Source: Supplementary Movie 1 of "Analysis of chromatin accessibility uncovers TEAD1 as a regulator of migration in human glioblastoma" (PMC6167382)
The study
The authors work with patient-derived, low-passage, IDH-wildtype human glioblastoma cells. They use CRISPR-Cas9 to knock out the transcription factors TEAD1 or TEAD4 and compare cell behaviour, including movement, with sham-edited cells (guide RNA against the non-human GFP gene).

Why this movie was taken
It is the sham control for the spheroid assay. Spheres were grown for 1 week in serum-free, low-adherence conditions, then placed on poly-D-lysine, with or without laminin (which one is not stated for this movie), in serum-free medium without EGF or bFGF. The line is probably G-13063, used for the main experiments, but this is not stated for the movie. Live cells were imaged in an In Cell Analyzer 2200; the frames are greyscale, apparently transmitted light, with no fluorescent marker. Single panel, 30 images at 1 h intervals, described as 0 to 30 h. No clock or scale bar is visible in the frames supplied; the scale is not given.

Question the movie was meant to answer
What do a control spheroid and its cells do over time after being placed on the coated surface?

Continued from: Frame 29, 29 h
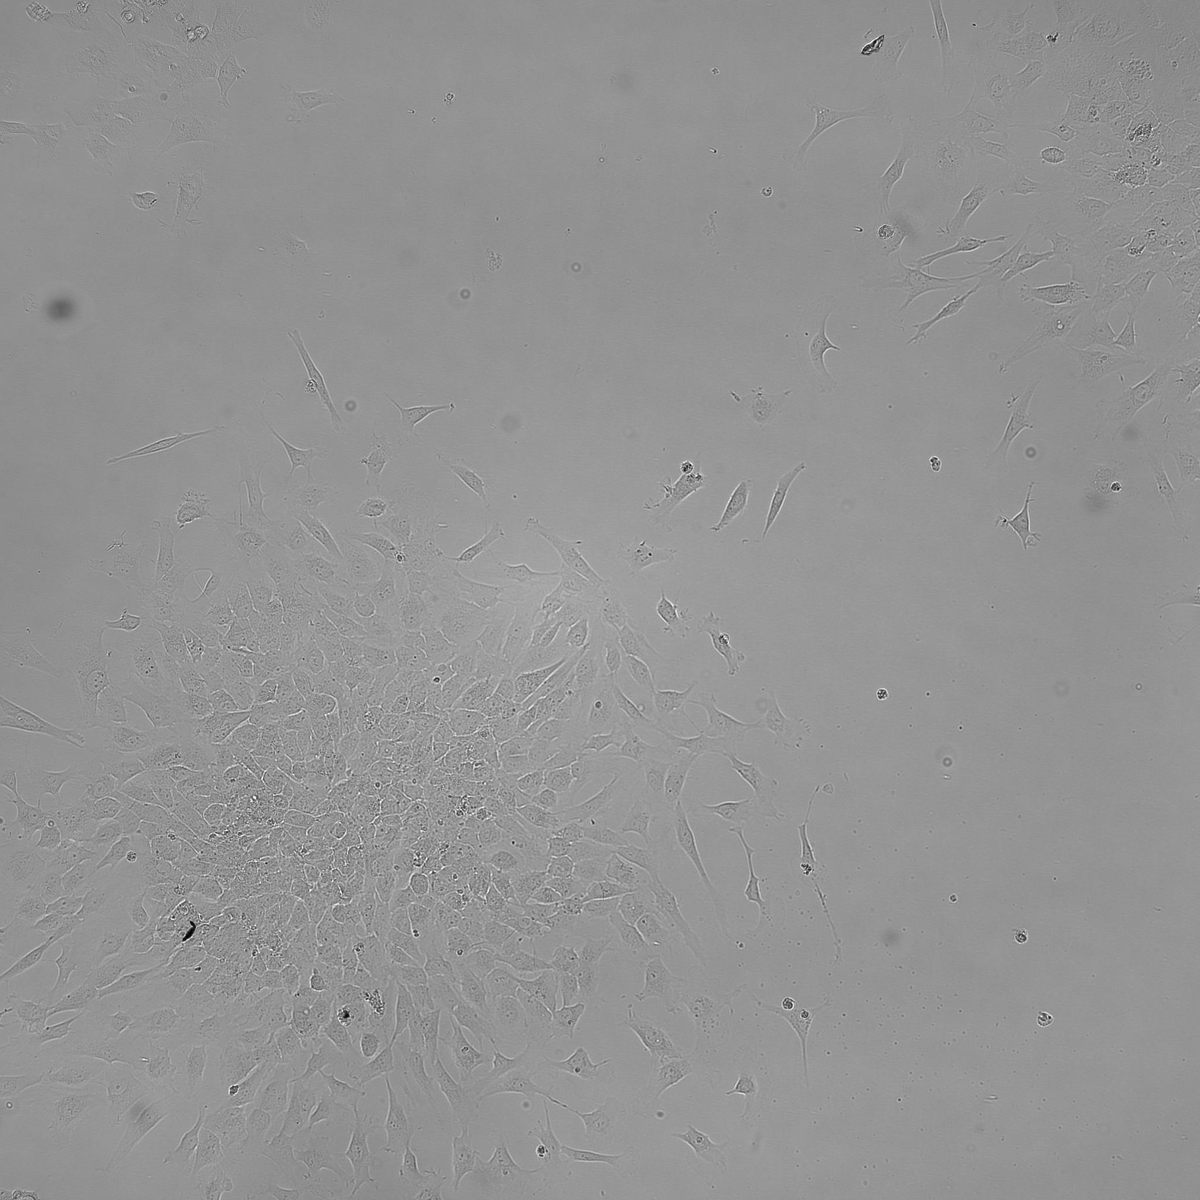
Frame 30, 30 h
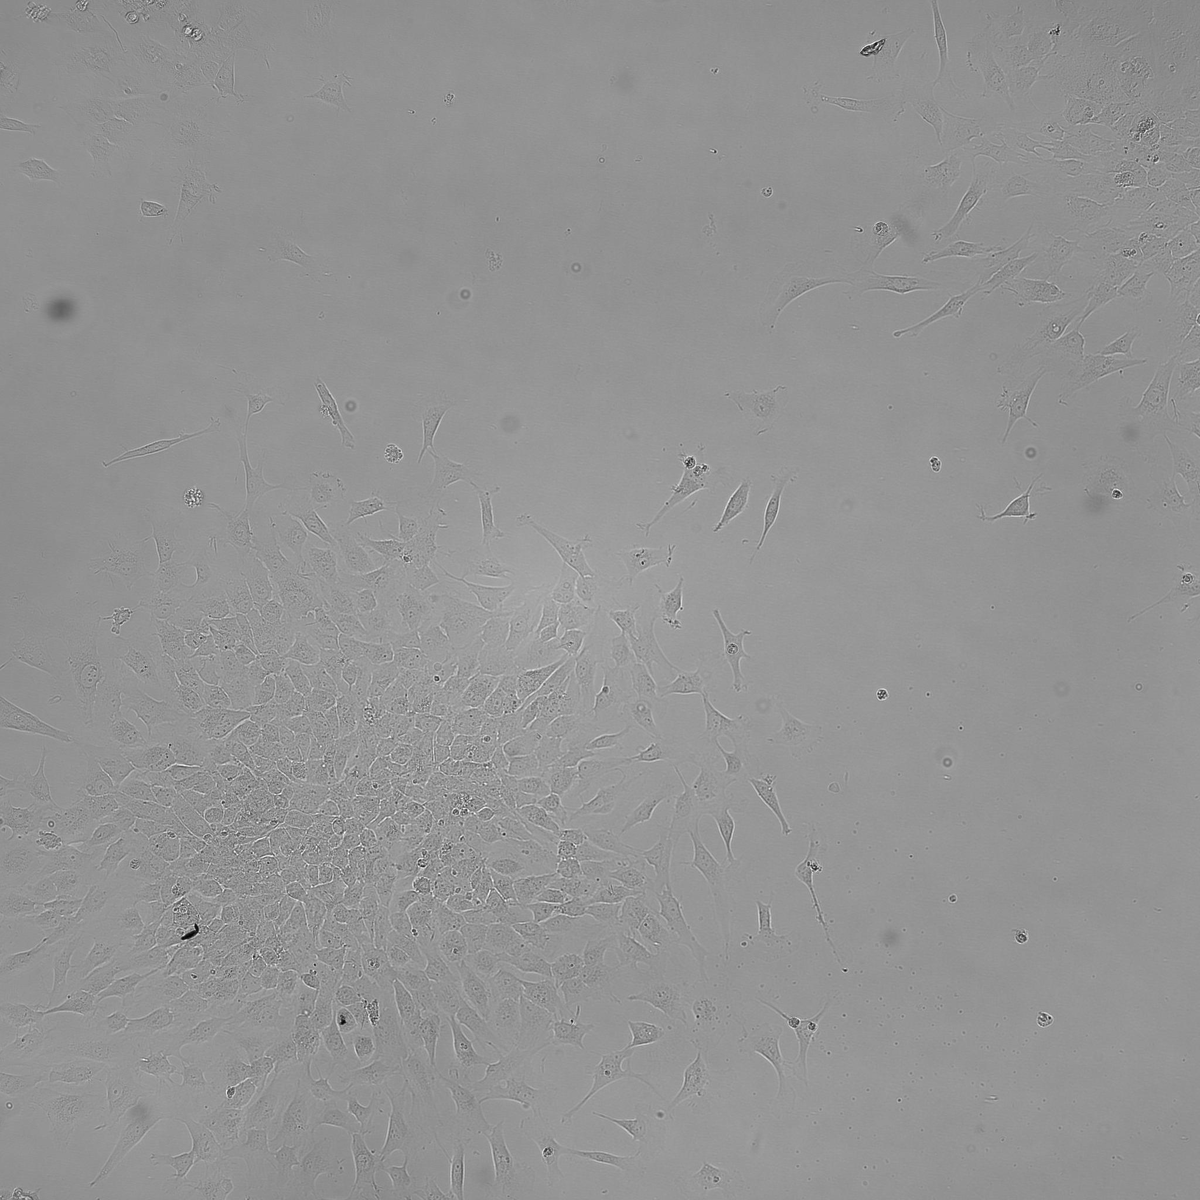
By 30 h the control spheroid has become a joined, polygonal central sheet that feeds migratory cells from its edge. Over this last hour the outer-flank cells pulled into clearer spindles and reoriented with only small outward gains, while one long free cell drew in its processes and became compact. Migration here probably alternates extension and retraction rather than running steadily. The small group again reshaped almost in place.

Two upper-rim cells have become round, blebbed bodies, and a third near the inner flank has contracted. One of the two is probably the cell that blebbed at 28 h and respread at 29 h, so repeated, reversible contraction explains it better than division or death; the others could be any of these, and no later frame can test them. The round cell near the dark-granule cell has now stayed round for about two hours, so it is a weaker mitotic candidate.

Across the movie, cell redistribution explains most of the spread, with a modest contribution from division. This is the baseline for the knockouts; the movie alone cannot show that TEAD1 or TEAD4 drives it.

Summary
A glioblastoma spheroid holds together by cell-cell adhesion. On a surface that offers grip, traction competes with that cohesion. At 0 h this sham-control sphere was a compact, attached ball with probing rim processes. Its rim cells laid down lamellae at 1 h and began moving their bodies out by 2 h. By 4 h the spread area was more than twice the original width, and deeper layers were feeding a monolayer. The core had nearly unpacked by 8–12 h, and spread then depended increasingly on cells moving apart. By 17 h the sheet was over four times the original width, with spindle-shaped cells leaving its edge. Dispersal continued to 30 h, more slowly relative to its size, while the centre stayed joined and polygonal and the outer part left the field. Actin-driven protrusion and myosin contraction probably power this, with open space and contact repulsion biasing it outward. Redistribution explains most of the spread; division is visible from about 11 h and probably contributes modestly.

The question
The movie answers this clearly in descriptive terms. The control spheroid flattens, spreads radially as a largely connected sheet, then sheds elongated, motile cells from its edge while its centre stays joined. The 0 and 4 h frames show the change from ball to skirt, 17 h shows the core flattened and escape under way, and 21 and 30 h show continued dispersal. Mechanism is answered only partly: adhesion, forces and TEAD activity are unlabelled, and the coating is not stated. Final spread is underestimated because cells leave the field. In the study's TEAD1-knockout movie the largest sphere is still compact at 30 h, which makes this control's unpacking the feature to explain, but one spheroid of each kind needs replicates.

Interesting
Crawling cells collect round bodies. Two lodged on a stellate cell of the small group by 14 h and stayed to 30 h. Several others lay still for hours until a free cell reached them, then travelled with it. Peripheral cells of other spreading aggregates take up particles and debris [PMC5691206], so this could be clearance of dying cells, but simple sticking is possible. I am confident of attachment, unsure of uptake. pH-sensitive dye on dead cells, with actin inhibition, would test it.

The small group's cells reshaped for hours with little net travel: after separating, one drifted two to three cell widths and the others barely moved. A cell leaving the crowd moved outward roughly five cell widths in seven hours. Crowding may supply direction rather than motility. I am moderately confident, with few cells. Tracking cells plated at graded densities, or on micropatterns released into open space, would test it.

Rounding, pairing and respreading within one to two hours, seen at 11, 21 and 27 h, show that some cells almost certainly divide without added EGF or bFGF, perhaps through autocrine signals or carry-over from sphere culture. Rounding with blebs is different: several cells blebbed and respread within an hour or two as single cells, so it signals neither division nor death by itself. A histone reporter, EdU and EGFR or FGFR inhibitors would test the cycling; a caspase reporter would test the blebbing.

